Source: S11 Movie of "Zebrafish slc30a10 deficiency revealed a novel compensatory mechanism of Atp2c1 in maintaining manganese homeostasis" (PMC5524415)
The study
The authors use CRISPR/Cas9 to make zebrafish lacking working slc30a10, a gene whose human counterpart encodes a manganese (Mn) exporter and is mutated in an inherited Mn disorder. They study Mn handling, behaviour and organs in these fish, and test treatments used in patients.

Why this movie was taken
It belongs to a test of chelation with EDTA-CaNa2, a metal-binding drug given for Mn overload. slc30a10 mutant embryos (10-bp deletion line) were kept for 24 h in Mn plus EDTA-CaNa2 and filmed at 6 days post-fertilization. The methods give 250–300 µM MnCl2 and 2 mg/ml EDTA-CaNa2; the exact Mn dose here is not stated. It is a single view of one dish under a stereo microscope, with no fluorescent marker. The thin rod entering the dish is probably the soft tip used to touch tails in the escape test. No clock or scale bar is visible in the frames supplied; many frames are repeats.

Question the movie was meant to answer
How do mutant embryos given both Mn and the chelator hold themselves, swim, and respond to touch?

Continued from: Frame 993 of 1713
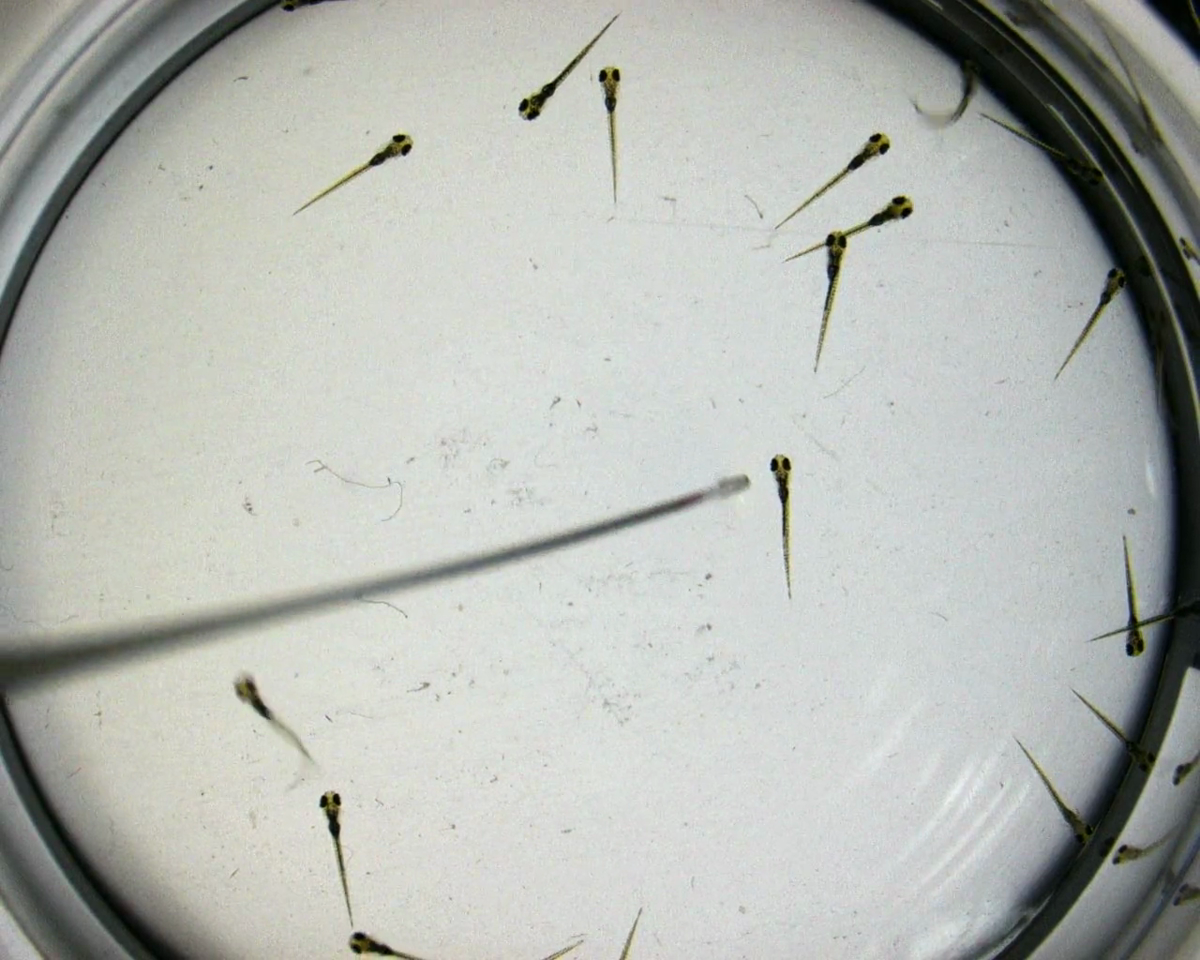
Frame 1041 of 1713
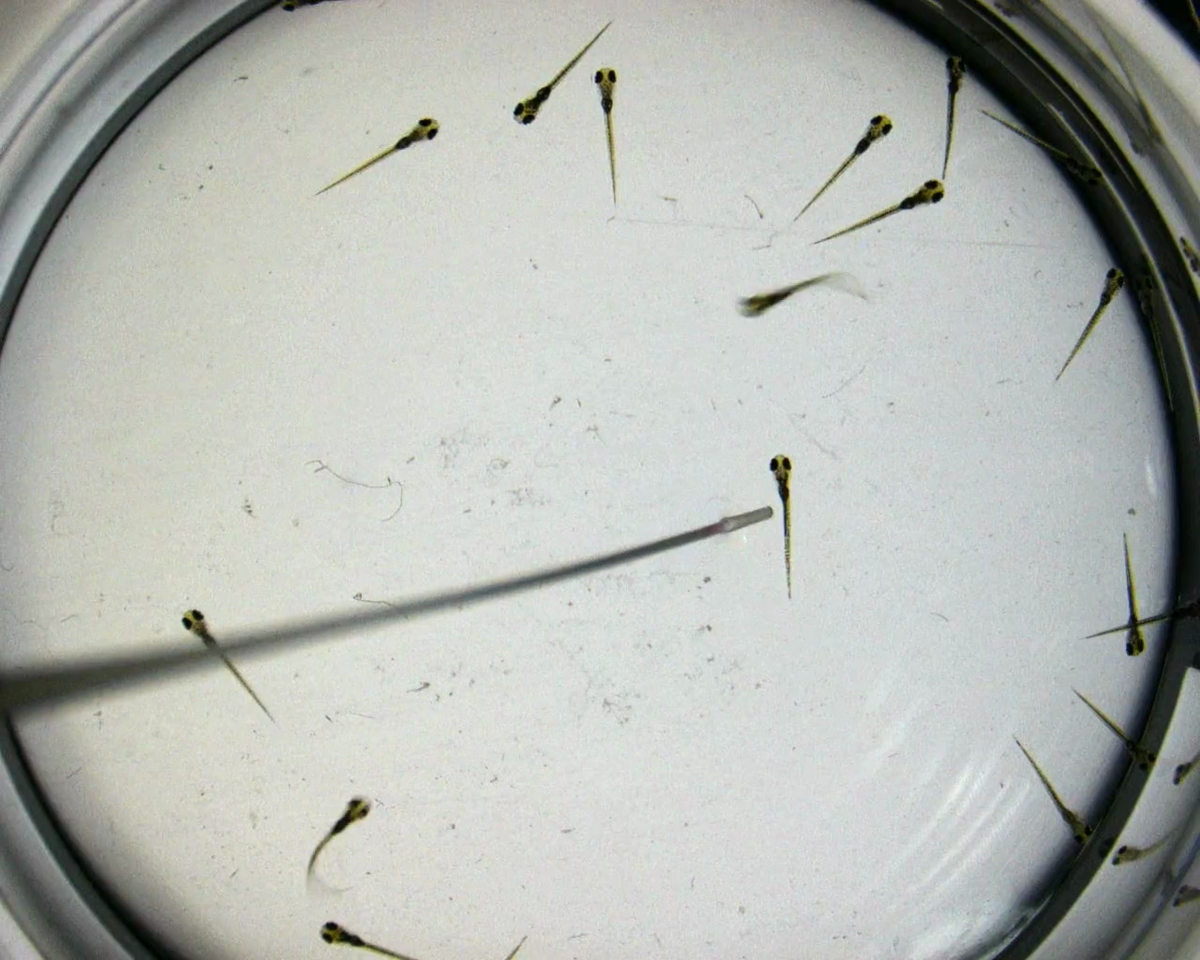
The larva that turned near the shaft now heads under it, which weakens the idea that it was fleeing. Its tail straightens while the body keeps creeping forward, as expected when axial muscle stops and the fish coasts. The shaft probably lies above it, and the larva emerges straight with both eyes visible, so a spontaneous turn now fits better than avoidance.

The mid-dish larva still does not bend as the tip closes to a sliver of its trunk. Touch neurons may not have been contacted, so this is not a failed escape.

Late in the interval, three widely separated larvae act almost together. One of the crossed pair, whose head has lain against its neighbour's tail, turns by more than 100 degrees and darts off with a blurred tail; contact with that tail could have set it off. The larva below the shaft curls its tail and turns, and another swims straight ahead. A vibration sensed by hair cells could link them, but the stillness of others makes coincidence equally plausible. The wall larva that had curled now rests straight and back-up, so posture again recovers after a strong bend.

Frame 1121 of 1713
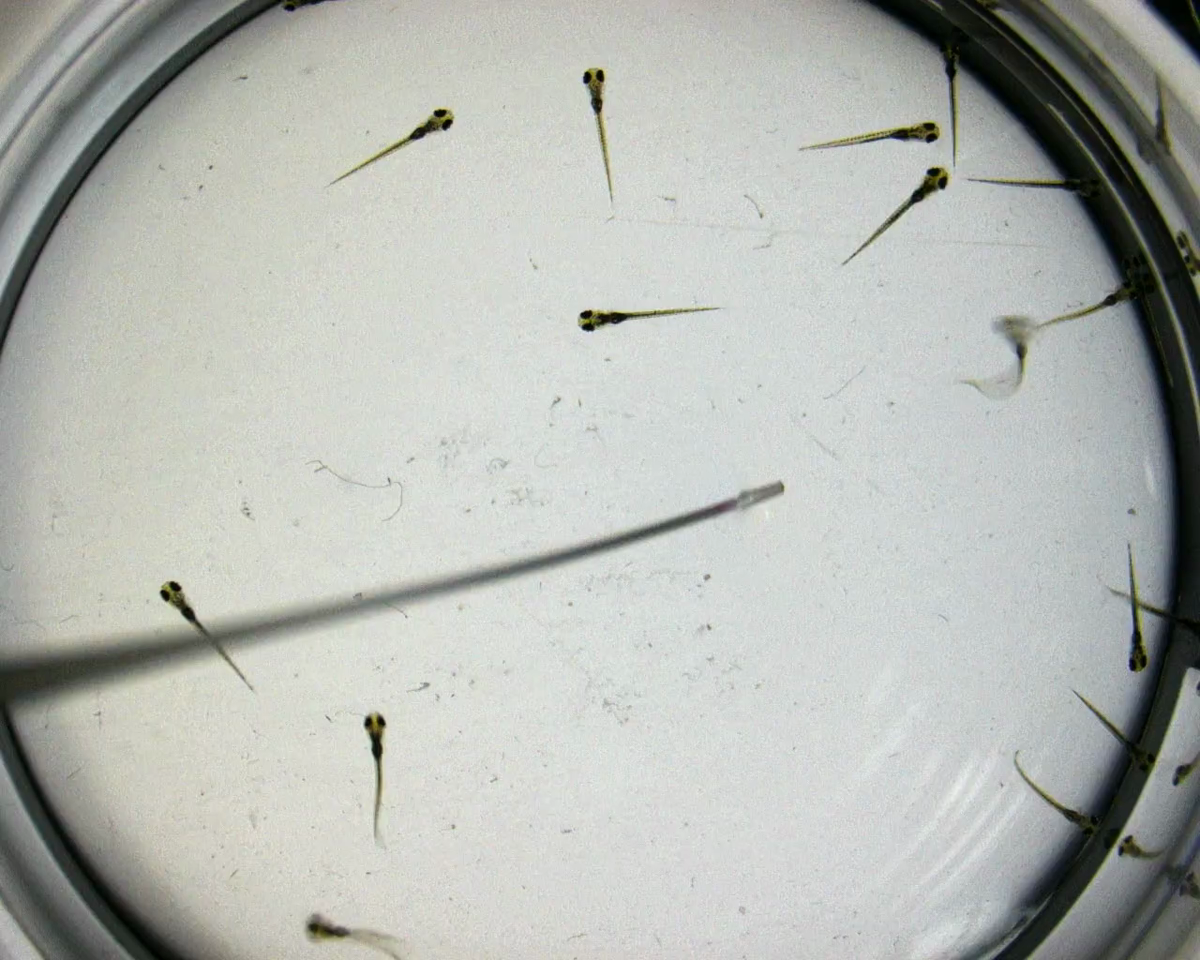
The mid-dish larva now gives the best-supported touch response in this dish. The tip reaches its trunk and, over the next two views, the larva is shifted sideways with it by about 0.15 body length while its tail trails slightly toward the rod, which is good evidence of physical contact. It stays otherwise still during this push; by the next view it is about one and a half body lengths away and heading roughly 50 degrees away from the contacted side. That direction fits touch neurons driving hindbrain escape cells, which excite motor neurons and trunk muscle on the opposite side, although the initial C-bend is not resolved. The brief delay suggests that pressure had to build before the escape began.

The larva then glides, straight and back-up, until its snout meets the tail of a wall larva. The wall larva's tail sweeps aside, and the swimmer bends strongly again, so contact between them is the likely trigger of this second bout.

One distant larva turns about 40 degrees while the push is under way, and another reverses and leaves the view a moment later, both before the escape itself. Shared vibration from the rod or coincidence could explain these. Swimmers that stop in open water still show both eyes, so balance remains functional.

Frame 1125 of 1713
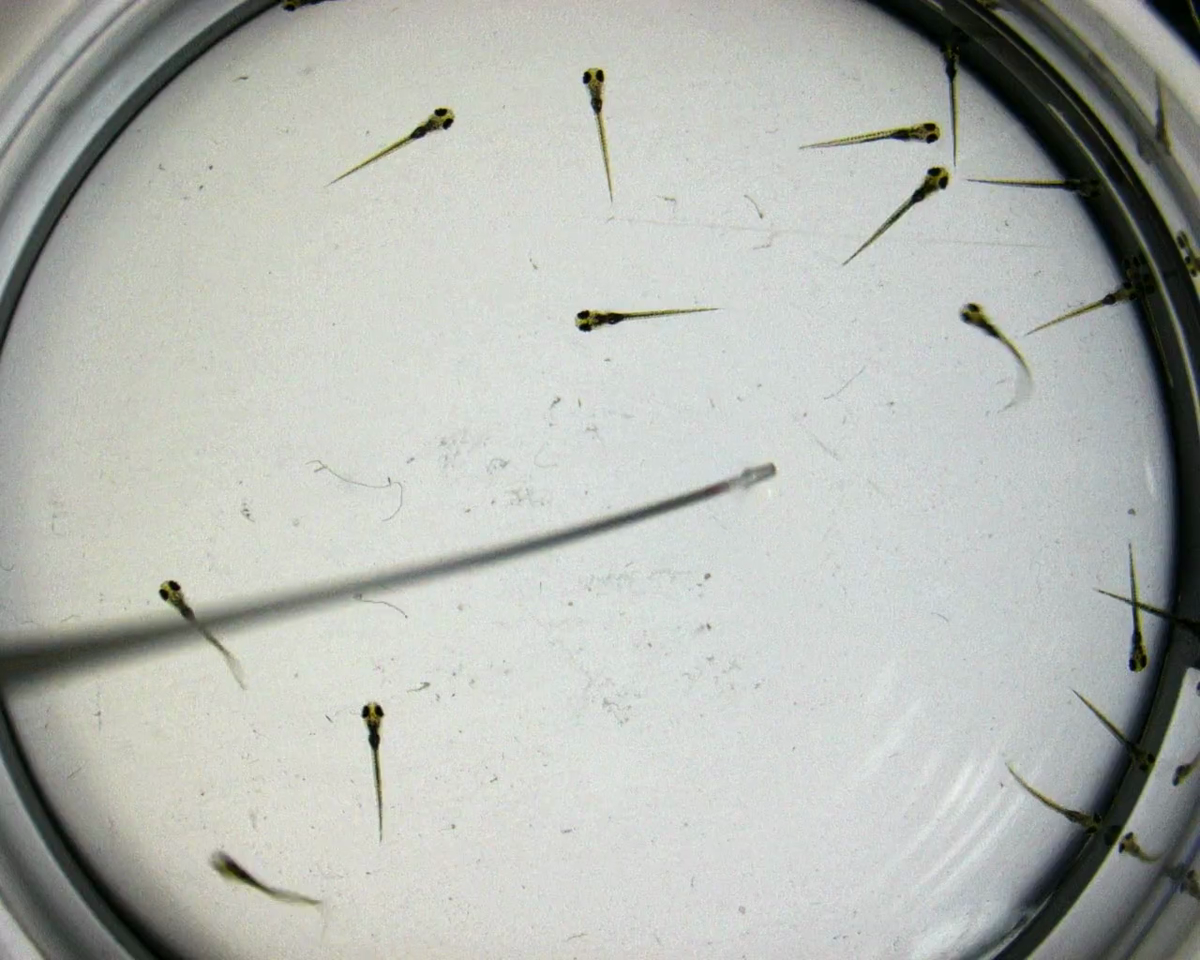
The escaped larva is now in a second, separate bout, which steers it away from the wall larva it had met head-on. Its earlier escape had already ended in a straight glide, so this bend is better explained by snout contact with the wall larva's tail than by the rod. Its tail stays bent toward the same side while its head swings roughly 45 degrees further that way, and it advances about a third of a body length. The bend is already shallower, so one-sided trunk contraction is probably giving way to propulsion. The wall larva straightens and stays in place, with no sign of prolonged arousal from the encounter.

Three larvae near the shaft are in different phases of swimming. The farthest covers nearly a body length with a bent tail. A second, whose tail tip had been beating, straightens and glides slightly forward. The third, crossed by the shaft in projection, begins beating only its tail tip, with its head nearly in place. The shaft is out of focus and probably above it, so touch is uncertain. This staggered timing favours independent bouts over a shared startle, and the latter two remain back-up.

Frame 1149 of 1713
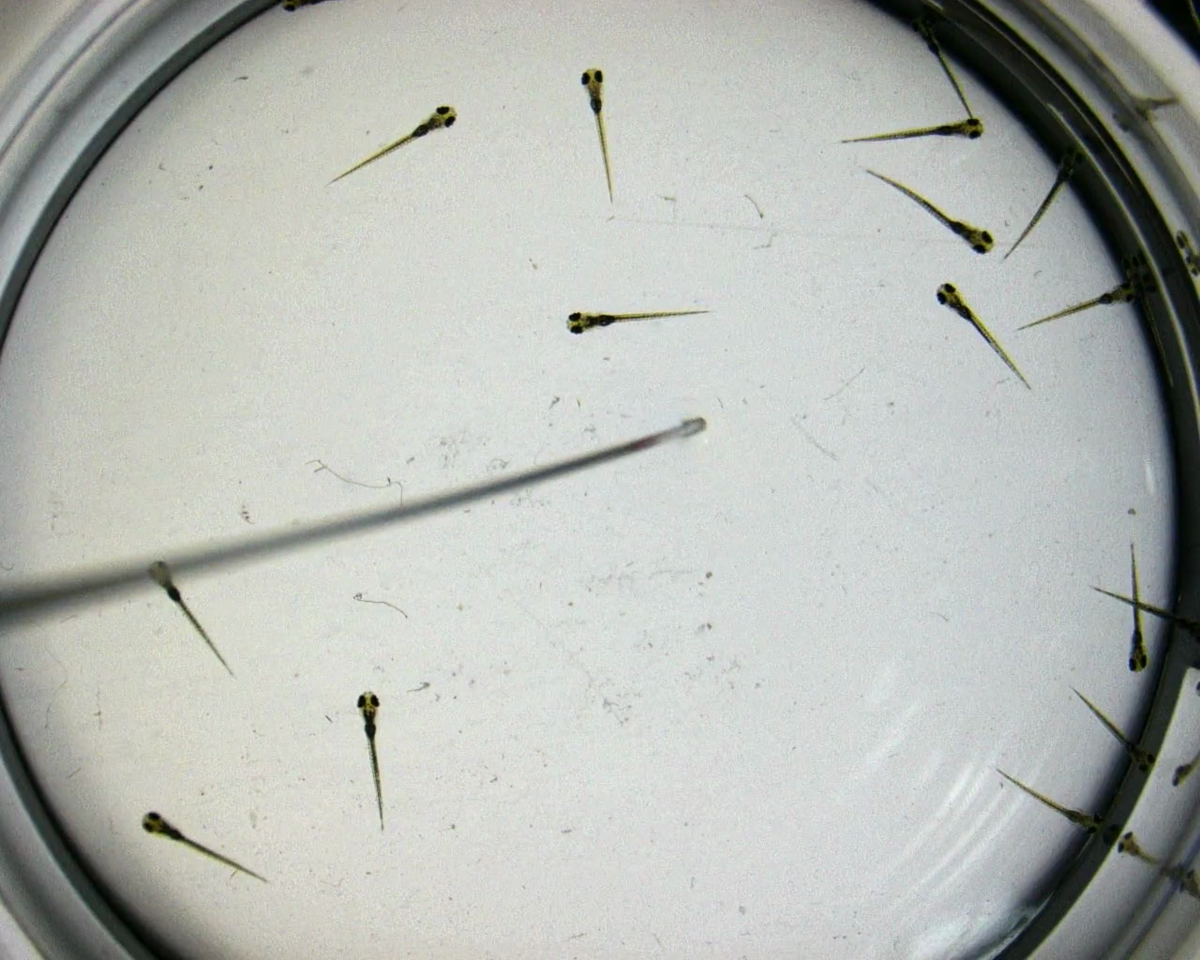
The escaped larva's second bout is ending just as a burst of movement breaks out among nearby larvae. It straightens, glides a short way and rests with both eyes visible, so its trunk muscles stop cleanly and it stays back-up.

As it straightens, at least three larvae a body length or so away move almost together. The nearest throws its tail into a strong curve, swings about 80 degrees and coasts as the bend unwinds; another beats its tail and advances; one by the wall bends and turns roughly 60 degrees. Larvae farther off and the adjacent wall larva stay still. Local water movement sensed by hair cells, sight, or neighbours disturbing one another could explain this clustering better than dish-wide vibration, though coincidence remains possible.

Near the shaft, two larvae finish their bouts and straighten; one glides on with both eyes visible. The tip moves toward the resting mid-dish larva but leaves a gap, so its touch response is untested.

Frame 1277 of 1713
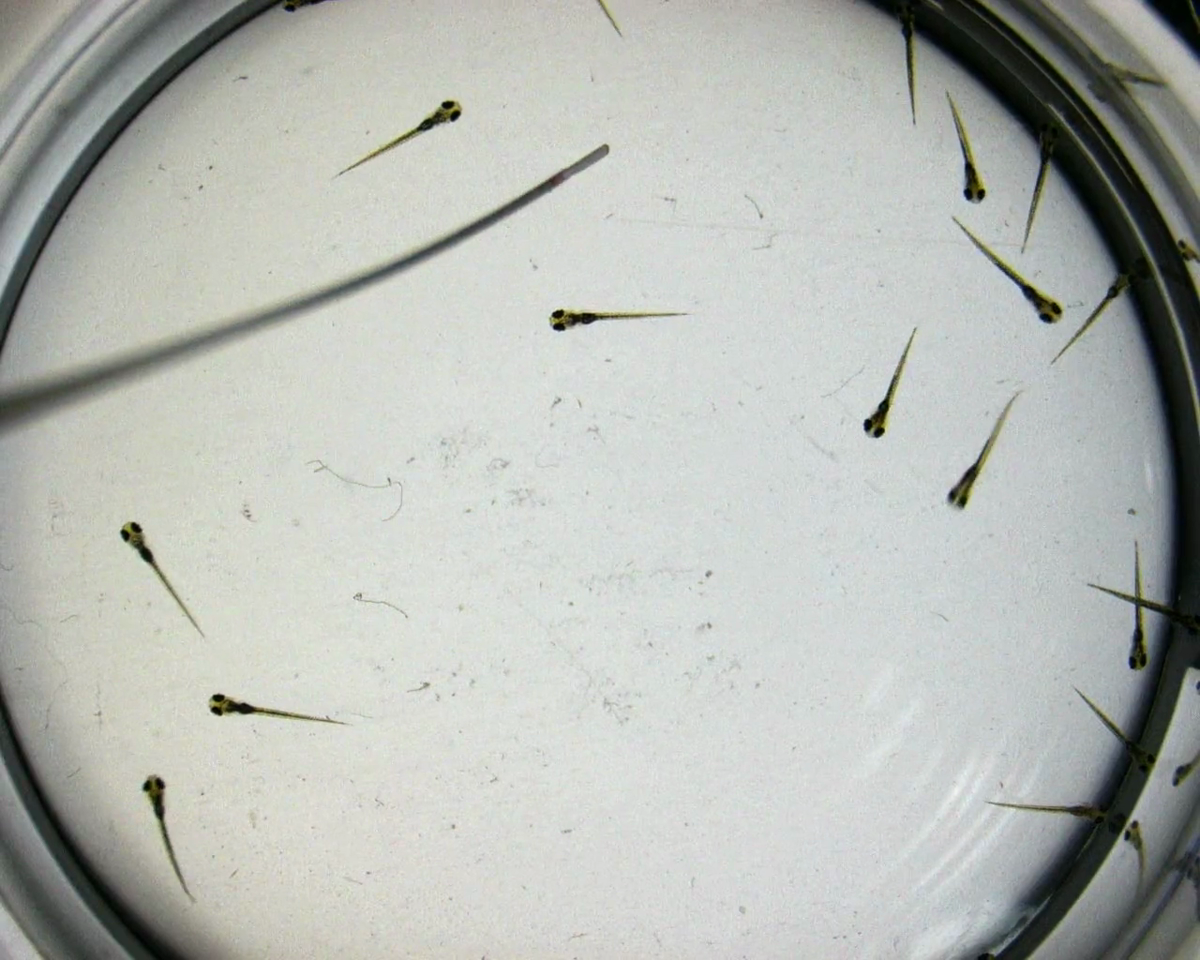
The larva resting ahead of the rod now makes a rod-evoked escape whose first bend is caught. It stays straight as the tip closes in beside the middle of its body. A single view then holds both the straight larva and a faint, strongly curved copy: the head has swung roughly 90 degrees or more away from the tip, and the tail has curled toward it. This is a C-bend driven by trunk muscle on the side opposite the rod. By the next view the larva is leaving at the edge, more than a body length ahead and only about 25 degrees off its old heading, so the counter-stroke brought it nearly straight again, as in other larval escapes.

A gap of one to two trunk widths still separates the tip from the straight body in the view that catches the bend. Water pushed by the tip, sensed by lateral-line hair cells, or sight may therefore have triggered it, unless a touch fell between views.

The mid-dish larva does not respond as the tip overlaps its head and trunk and then crosses to its other side. It is hardly displaced, so the tip probably passed above it.

Far from the tip, two widely separated larvae turn about 80 and over 100 degrees, and more bends follow in the crowded group by the wall, probably spontaneous or set off by neighbours. Most open-water swimmers end straight and back-up.

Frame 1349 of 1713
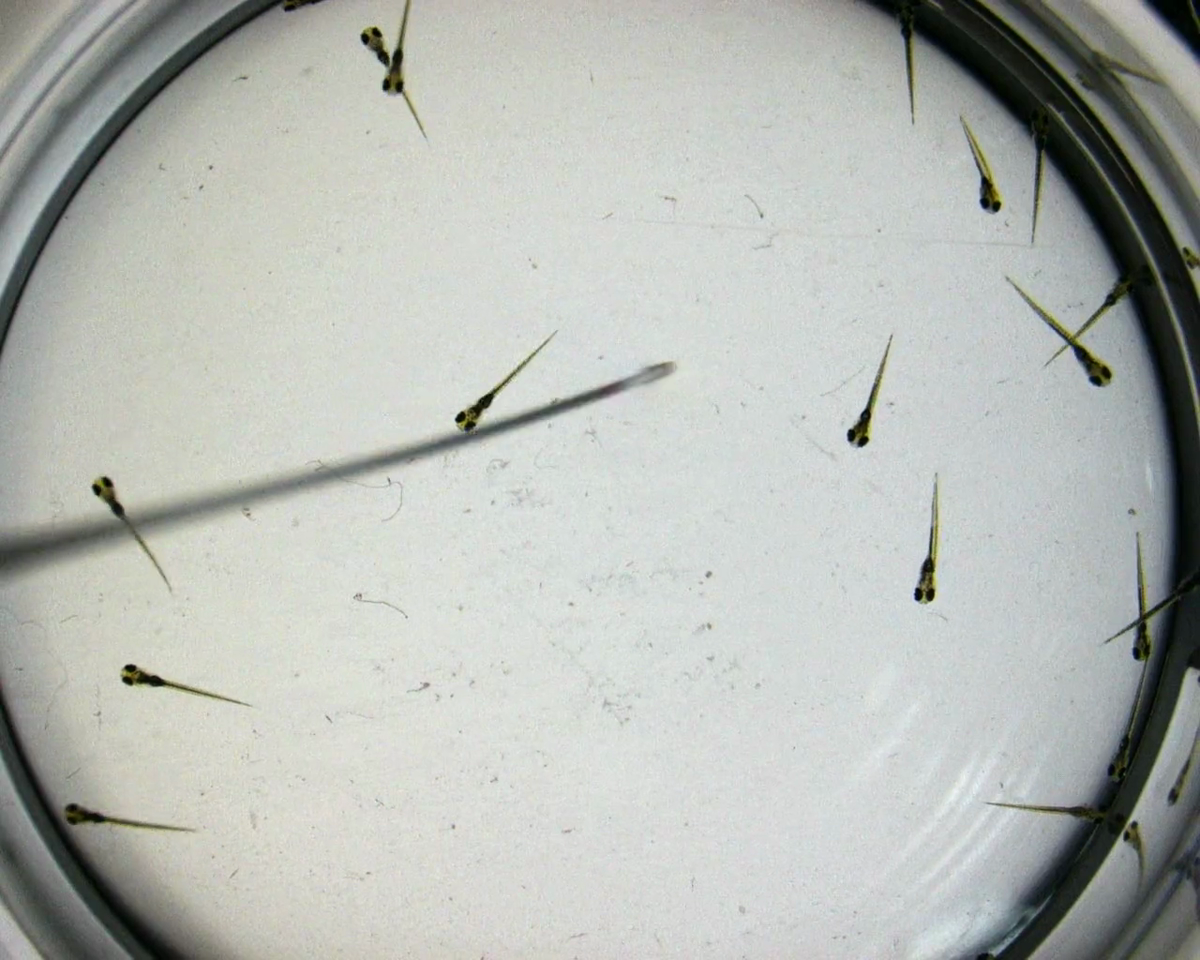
The larvae are mostly swimming without contact in this interval. The mid-dish larva turns roughly 40 degrees and glides to rest while the tip is still about a body length away. The tip then overlaps its tail end and the shaft sweeps across to its head, yet it neither bends nor is pushed. The rod therefore probably passed above it, which leaves its tail-touch response untested.

Around this sweep, a larva on the rod's other side turns about 90 degrees as the rod recedes, while two larvae near the wall bend and change heading. Another pair then moves: one turns nearly 90 degrees, while the other beats its tail and swims under the oncoming shaft, which argues against visual avoidance. Water movement sensed by lateral-line hair cells could link these bouts, but resting neighbours leave coincidence open.

The first turner then overlaps an incoming larva without an obvious response, perhaps at different depths. Both eyes remain visible after most turns in open water, so balance persists.

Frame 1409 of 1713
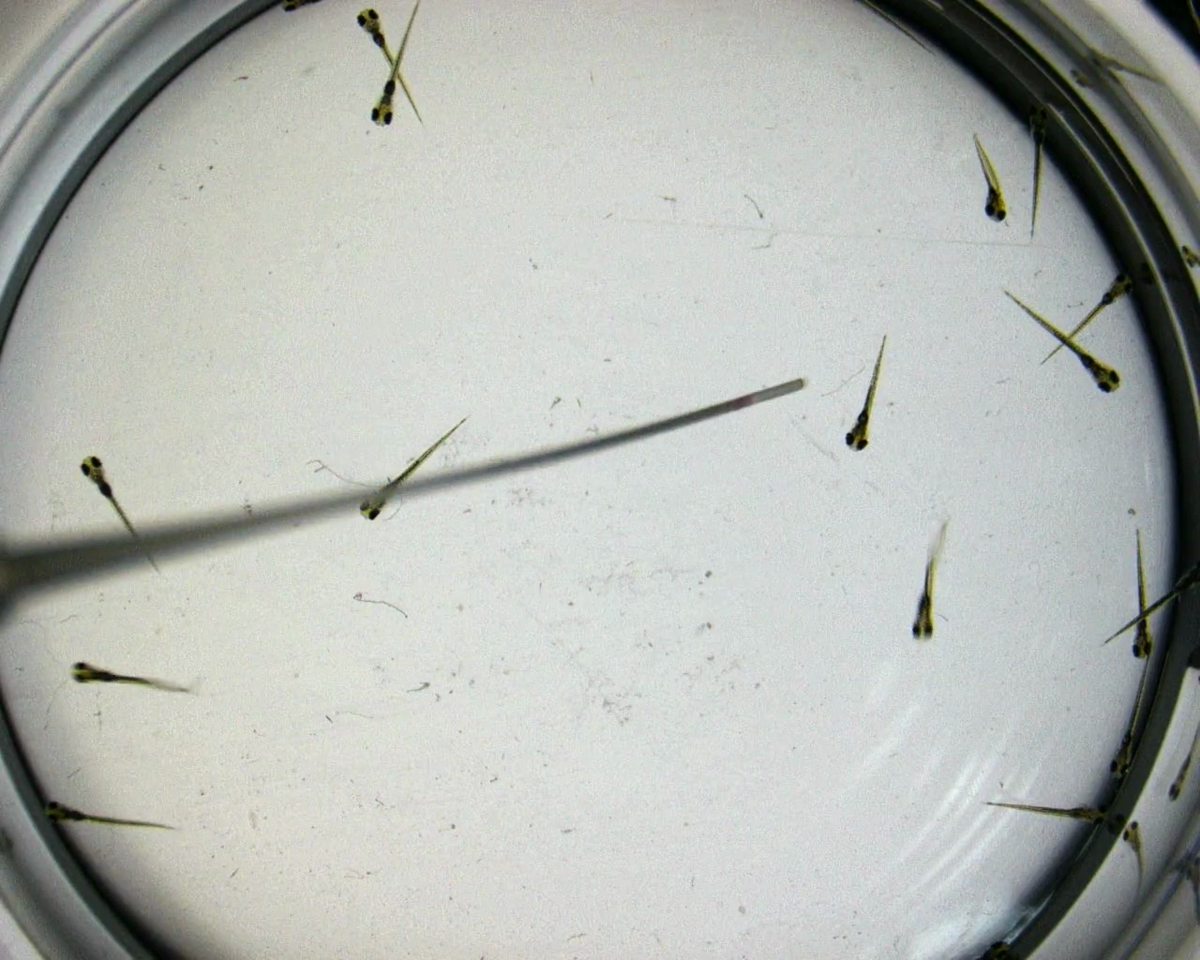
The larvae now show mainly forward swimming rather than turning or touch-evoked escape. The mid-dish larva beats its tail and swims about one body length along its existing heading, then straightens under the shaft with its head emerging on the far side. In other larvae, near-equal alternating drive to left and right trunk muscle produces this kind of forward bout. It again swims toward the rod, which further weakens visual avoidance, and its lack of bending beneath the shaft fits a rod above it.

Two larvae on opposite sides of the dish then beat only their tail ends and advance, while the larva nearest the tip stays still. A gap of roughly half a body length leaves its touch response untested.

The crossed pair slide apart, each head-first in opposite directions without visible bending. Gentle swimming, probably by small tail or pectoral-fin strokes, fits better than one shared current. A wall larva bends and mostly leaves view. Posture in open water remains back-up.

